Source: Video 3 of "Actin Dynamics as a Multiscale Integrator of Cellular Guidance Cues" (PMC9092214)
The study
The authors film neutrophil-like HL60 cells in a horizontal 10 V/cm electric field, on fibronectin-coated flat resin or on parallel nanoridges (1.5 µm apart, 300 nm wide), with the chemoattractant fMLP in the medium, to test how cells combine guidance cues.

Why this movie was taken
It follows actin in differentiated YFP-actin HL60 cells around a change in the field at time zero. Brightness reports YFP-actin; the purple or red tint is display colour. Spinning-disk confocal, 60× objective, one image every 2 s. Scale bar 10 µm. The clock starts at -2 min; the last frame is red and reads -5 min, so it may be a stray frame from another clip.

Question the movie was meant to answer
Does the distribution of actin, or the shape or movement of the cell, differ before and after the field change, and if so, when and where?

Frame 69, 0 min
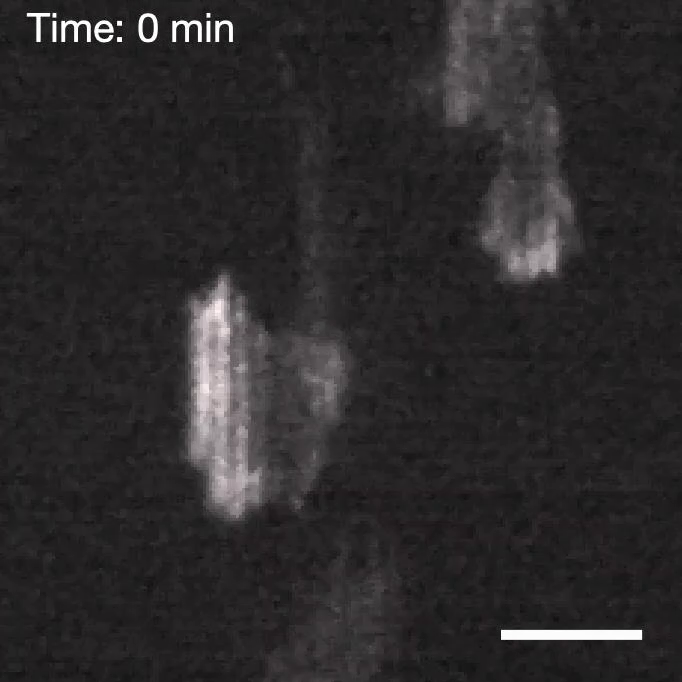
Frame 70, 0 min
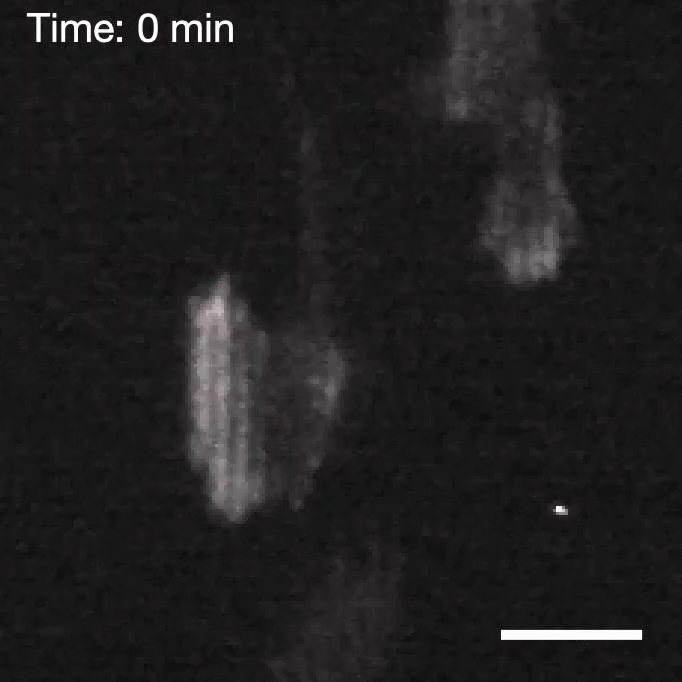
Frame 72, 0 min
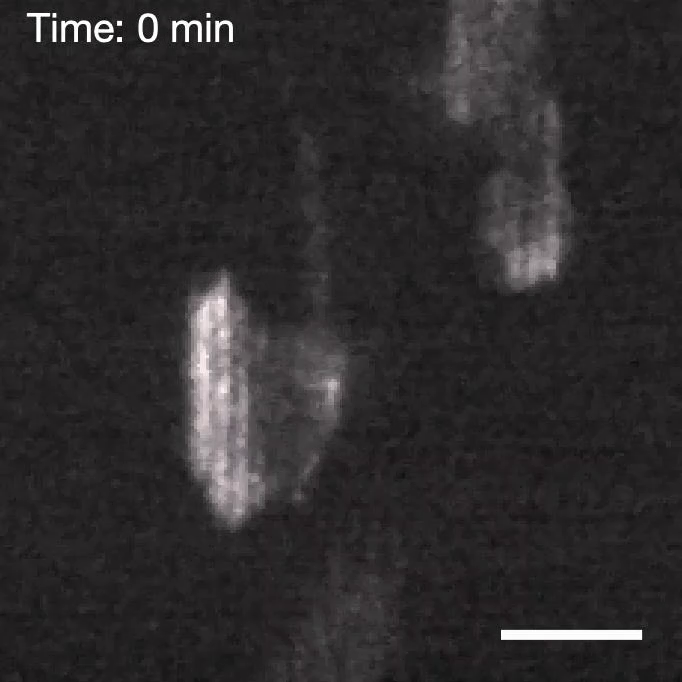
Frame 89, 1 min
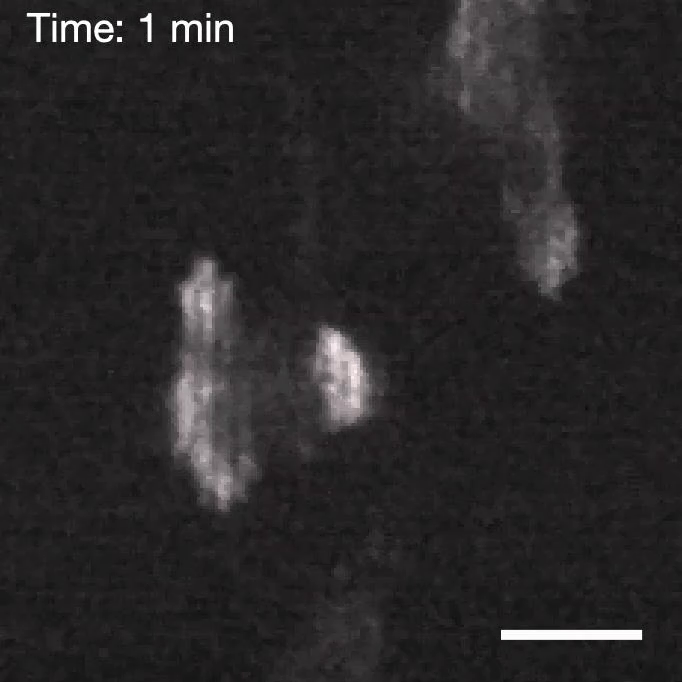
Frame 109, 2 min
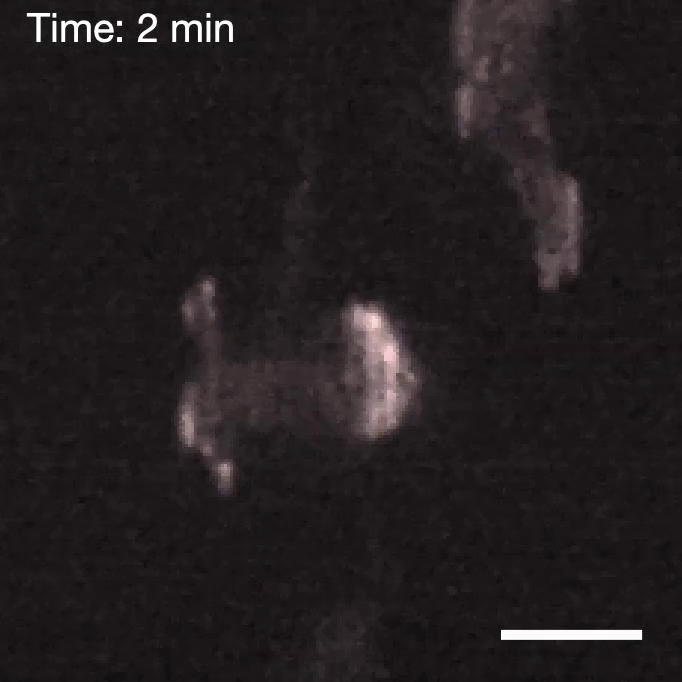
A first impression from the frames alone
Two opposed fronts run together, and the old one still advances. Seen: after the new front forms, the old flank keeps its streaks and creeps slightly farther outward, so the cell stretches between two actin-rich edges for more than a minute. Known: in many models of neutrophil polarity, competition for limiting activators or membrane tension lets one front suppress others quickly. Inference: inhibition between fronts is slow or weak here, perhaps because ridge-anchored actin stabilises the old front. The companion flat-resin cell, known only from the notes, turned by swinging its front round, so topography may choose between switching and turning.

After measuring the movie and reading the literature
Old cell front advances after new one starts
In one neutrophil-like cell, after the electric field was flipped, a second actin front grew on the opposite side while parts of the old front still crept about a micrometre farther out, before it faded and let go over the next minute or so.

A migrating neutrophil normally has one front. Here the field is flipped while the cell moves left, and the question is how quickly the old front gives way. This is one cell, the one in the paper's Figure 3A-C, on ridges perpendicular to the field. Clock and tint place reversal at about frame 61. There was no signalling or tension readout and no no-reversal control, so cause is untested.

What is seen is real. About 10-22 s after reversal an actin spot appears on the right and becomes a front advancing at about 4 µm/min. The left front does not stop at once. From 22 to 44 s three of four row bands move 0.6-1.1 µm farther left and one hardly moves; from 44 to 66 s only the two lower bands continue. A new streak lights up 1.06 µm farther out by frame 85, after the new front exists. Jitter is under 0.1 µm and fixed and relative thresholds agree, so drift or segmentation cannot explain it. I do not claim that the streak is the next ridge: streak spacing is 1.06-1.35 µm, not the stated 1.5 µm.

The first reader overstated one part. The old front is weakened: mean edge speed more than halves after 44 s, its actin signal halves by frame 97-100 as the right side doubles, it splits in two, and by frames 124-133 it is a retracting tail. Co-advance lasts about half a minute; co-existence about 100 s.

The best reading is quick initiation at the new side and delayed shut-down at the old. Delay is seen; weak inhibition is not, because the old front loses within 1-1.5 min. That ridges sustain the old front is not supported: in the one flat-resin reversal the left edge advances 5.8 µm between 6 and 90 s. That cell grows no second front and swings round, so it is not a matched control. In the one parallel-ridge cell a lobe extends right while left actin persists, but its left edge lies at the image border. The full pattern repeats in 0 of 3 other movies.

The paper shows both fronts together and calls the new waves isolated from the old front; it does not state the continued advance. The sequence is known in kind: reversing HL60 cells activate the rear first and lose the old front later, giant Dictyostelium show two timescales under field reversal, and losing HL60 fronts keep advancing until late. What remains is one cell's stepwise version, a modest new case.

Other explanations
1. Ridge-anchored actin sustains the old front (first reader's idea): about 12%. For: streaks stay nearly fixed. Against: 1 of 1 flat cells advances its old front longer and farther (5.8 µm, to 90 s), though that cell has no competing front so is not a matched control; and the ridge front breaks up within about 10-20 s of its last step. Whether ridges favour a separate front over a swing is the authors' claim, untested here.
2. Spontaneous second front unrelated to reversal: about 13%. For: single cell, no no-reversal control; neighbours have several lobes before reversal. Against: cathodal side and within about 22 s.
3. Old edge displaced passively by stretch or spreading: about 8%. Against: a new actin streak forms farther out. Untested directly.
4. Drift, display or threshold artefact: about 2%. Near-stationary streaks; relative and fixed thresholds agree; jitter <0.1 µm.

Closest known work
NEAREST: PMC8595366 (2021; opened, passages). HL60 in channels, optogenetic rear stimulation, 78 reversing cells. Same: new end becomes a front before the old one declines; stretch in a 'tug-of-war' peaking at 45 s. Differs: channels, light-driven receptor, Cdc42 readout; no field or ridges.
PMC8942472 (eLife 2022; opened): giant Dictyostelium, field reversal, new-front initiation within 3 min and slower inhibition at the old front, 'two distinct processes with different timescales'. Differs: species, giant cells, minutes.
PMC10150694 (2023; opened, passages): losing HL60 front keeps moving forward, slower, until about 90% of the decision. Differs: fronts split by an obstacle.
PMC4900667 and PMC10553818: abstracts only; membrane tension as long-range inhibitor, and local negative feedback of Rac.
LEFT AS NEW: one cell's measured, stepwise old-edge advance under field reversal across ridges.

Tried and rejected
Whole-cell left-edge percentile with a peak-tied threshold mixed retreating and advancing rows; replaced by row bands. Counting bright components as fronts: broken up by streaks and neighbours, no conclusion. Neighbour cells as repeats: lobed before reversal. Drift as cause: rejected, streaks near-stationary. Ridge anchoring as cause of late advance: weakened by the flat cell, not excluded because that cell lacks a competing front. 'Old front unaffected' rejected: actin falls and speed halves. Streak = ridge: spacing 1.06-1.35 µm versus 1.5 µm, left open. Intensities across tint changes were not compared.

